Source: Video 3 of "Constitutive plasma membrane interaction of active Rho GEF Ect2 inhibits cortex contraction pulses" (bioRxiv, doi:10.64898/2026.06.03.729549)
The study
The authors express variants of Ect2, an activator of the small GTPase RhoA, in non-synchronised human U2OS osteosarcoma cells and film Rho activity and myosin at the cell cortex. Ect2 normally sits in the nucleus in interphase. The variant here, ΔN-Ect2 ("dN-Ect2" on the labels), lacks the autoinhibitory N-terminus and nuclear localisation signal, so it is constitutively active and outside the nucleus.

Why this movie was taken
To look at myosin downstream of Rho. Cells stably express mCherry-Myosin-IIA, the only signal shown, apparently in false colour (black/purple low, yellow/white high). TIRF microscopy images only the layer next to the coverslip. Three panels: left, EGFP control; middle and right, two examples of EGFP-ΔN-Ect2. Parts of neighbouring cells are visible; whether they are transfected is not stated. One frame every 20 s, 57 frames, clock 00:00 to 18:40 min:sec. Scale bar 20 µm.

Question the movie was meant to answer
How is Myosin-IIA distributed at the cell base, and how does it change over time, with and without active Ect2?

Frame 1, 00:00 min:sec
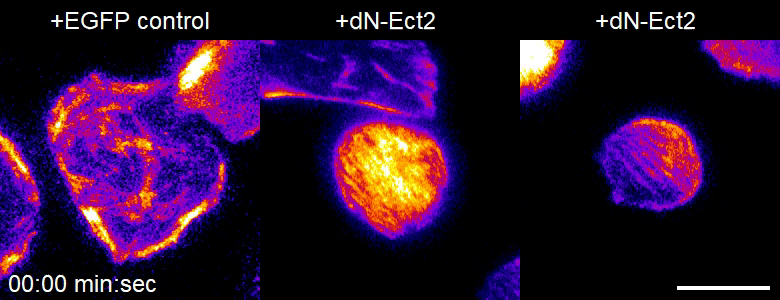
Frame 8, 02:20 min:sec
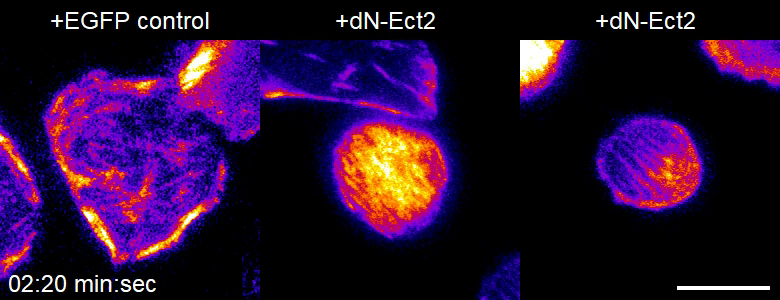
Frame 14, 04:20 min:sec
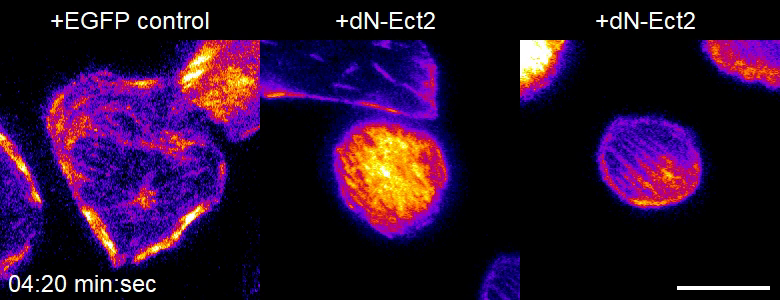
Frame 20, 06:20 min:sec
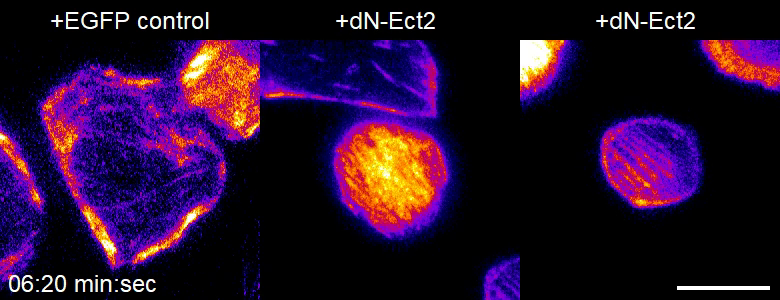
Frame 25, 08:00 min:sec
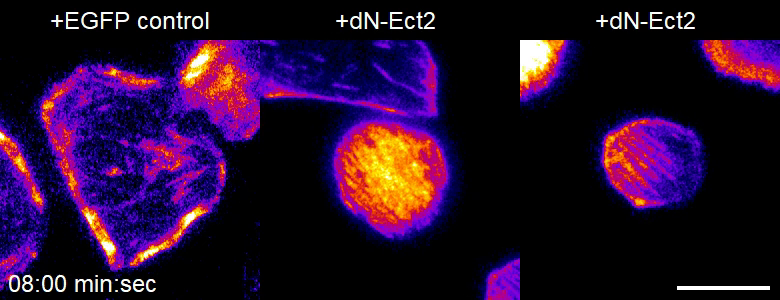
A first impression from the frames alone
A second cell may run the same slow myosin cycle, in the same field as the steady dense ΔN-Ect2 cell. Seen: the visible part of this neighbour carries little basal Myosin-IIA around 02:00-04:00. It shows parallel fibres around 04:20-05:20, becomes strongly loaded from about 06:20, peaks around 08:00-10:00, empties by 13:20-15:20 and regains a myosin rim by 17:00-18:40. Its edge seems slightly drawn in while loaded and spread further when empty. Slow timing, parallel fibres and the edge relation all resemble the circulating cell, and differ from control pulses lasting a few minutes. Inference: a circulating zone is passing through the visible sector. If so, circulation is not a single-cell oddity, and steady and cycling states coexist under identical imaging conditions, arguing against a dish-wide or focus cause. Transfection is not stated, only a sector is visible, and only about one cycle is covered.

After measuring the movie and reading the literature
The "second" cycling cell is the same cell
The neighbour in the corner of the middle panel is not a second cell with circling myosin: it is the corner of the very cell shown in the right panel, because the two panels are overlapping crops of one recording.

The first reader saw a partly visible neighbour in the lower-right corner of the middle panel whose basal myosin slowly rose and fell, and suggested that a second cell was circulating myosin beside the steady one. The rise and fall is real: the patch is dim at 01:20-02:40, peaks at 10:20, is lowest at 15:40 and then recovers, with a coefficient of variation of 0.48 against 0.04 for the steady cell.

The "second" cell, however, is Cell 2 itself, so the number of additional circulating cells is 0. The overview in Fig. 3A shows that the middle and right panels were cut from one field, with overlapping boxes, and that the box around Cell 1 clips Cell 2. I tested this in the pixels. One shift, 138 by 143 pixels, aligns the panels, with traces agreeing at r = 0.9998. More decisively, the frame-to-frame noise agrees at r = 0.777 there, only at zero lag, and that shift is the best of 361 nearby ones in 57 of 57 frames. Across 49,940 placements in the EGFP panel the same test never exceeds 0.077; elsewhere in the right panel it reaches 0.22. Two different cells, even synchronised ones, cannot share camera noise. Cell 1's edge, visible in both panels, returns the same shift, and the dimmer look is display scaling: measured gain 0.562, predicted 0.565.

The guess that a circulating zone was passing is therefore right, but trivially so. It is Cell 2's clockwise zone, about 28 degrees per minute, which the paper marks with arrows, plots in Fig. 3B and counts in Fig. 3D-E. Counting the corner as another example would count one cell twice.

The edge claim needs correcting. Sector area correlates weakly and positively with load in the same frame (+0.20 to +0.44), and negatively with load four minutes earlier (-0.82 to -0.86), but the time of smallest area depends on the threshold. This is one sector of one cell over one cycle.

What survives is that one steady and one cycling cell share a field, which argues against a dish-wide or focus cause; the paper's overview already shows this. Circulation is not a single-cell oddity either, but that rests on the authors' counts and on circling zones in three other movies, one measured and two judged by eye, not on this corner. Mechanism and Ect2 level in these cells were not tested.

The practical lesson is about layout: the passages read do not say that panels 2 and 3 overlap, so neighbours in one panel should be checked against the other before being treated as extra cells.

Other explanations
1. A distinct second circulating cell: excluded. Two cells cannot share frame-by-frame pixel noise (0.777 at one placement; maximum 0.077 over 49,940 placements in the EGFP panel). Below 1%.
2. Two cells synchronised by a common stimulus: excluded by the same noise test and by Cell 1's edge giving the same shift. Below 1%.
3. Focus, illumination or bleaching as cause of the cycle: rejected. Cell 1 in the same recording has CV 0.04 and r = -0.31 with the corner, and the mean of a box around Cell 2 varies with CV only 0.035.
4. Cell moving in and out of the crop: not the main cause. Sector area does vary (1261-1723 px at one threshold), but same-frame r with load is only 0.22, while load changes about fourfold (10.5-44.9).
5. Whole-base rise without circulation: rejected for Cell 2 by the steadily advancing rim phase. The upper-right neighbour of the right panel is anticorrelated with the corner (r = -0.56); its cause was not examined, and it is not counted as circulating.

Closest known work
Nearest: source preprint 10.64898/2026.06.03.729549 (opened): the same cell and movement, plotted. Nothing is left as new.
PMC9206115 (opened, passages): Ect2 overexpression drives Rho waves in starfish oocytes and, with RGA-3/4, in Xenopus oocytes. Same: Ect2-driven Rho waves. Differs: egg cortex, not the adherent rim of a somatic cell.
PMC7710677 (opened, passages): Rho and myosin contraction pulses in U2OS cells tuned by GEF-H1. Same: cell type, TIRF. Differs: local pulses, not one circling zone.
PMC4932180 (search result only, not opened): myosin clusters rotate in fission yeast cytokinetic rings; a different structure.

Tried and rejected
Whole-panel correlation of EGFP against the right panel gave r = 0.78, but at a shift leaving a small overlap of smooth signal; not trusted, and replaced by the noise test. The first EGFP noise control used 3-px steps and could have missed a sharp match, so it was rerun at every pixel: maximum 0.077. An inferno LUT inversion fitted worse than Fire (mean distance 23.9 against 5.0). Movie 1 panel 3, left cell: irregular phase drift of +16 deg/min in a ring overlapping its neighbour; no claim. Movie 4: the rim of a neighbour at the left edge brightens and fades by eye, which might be a true second cycling cell; only a sliver is visible, it was not measured, and it is not counted. Only three literature searches were run; they returned no circumferential Rho or myosin circulation in adherent cells, which is weak evidence of absence.

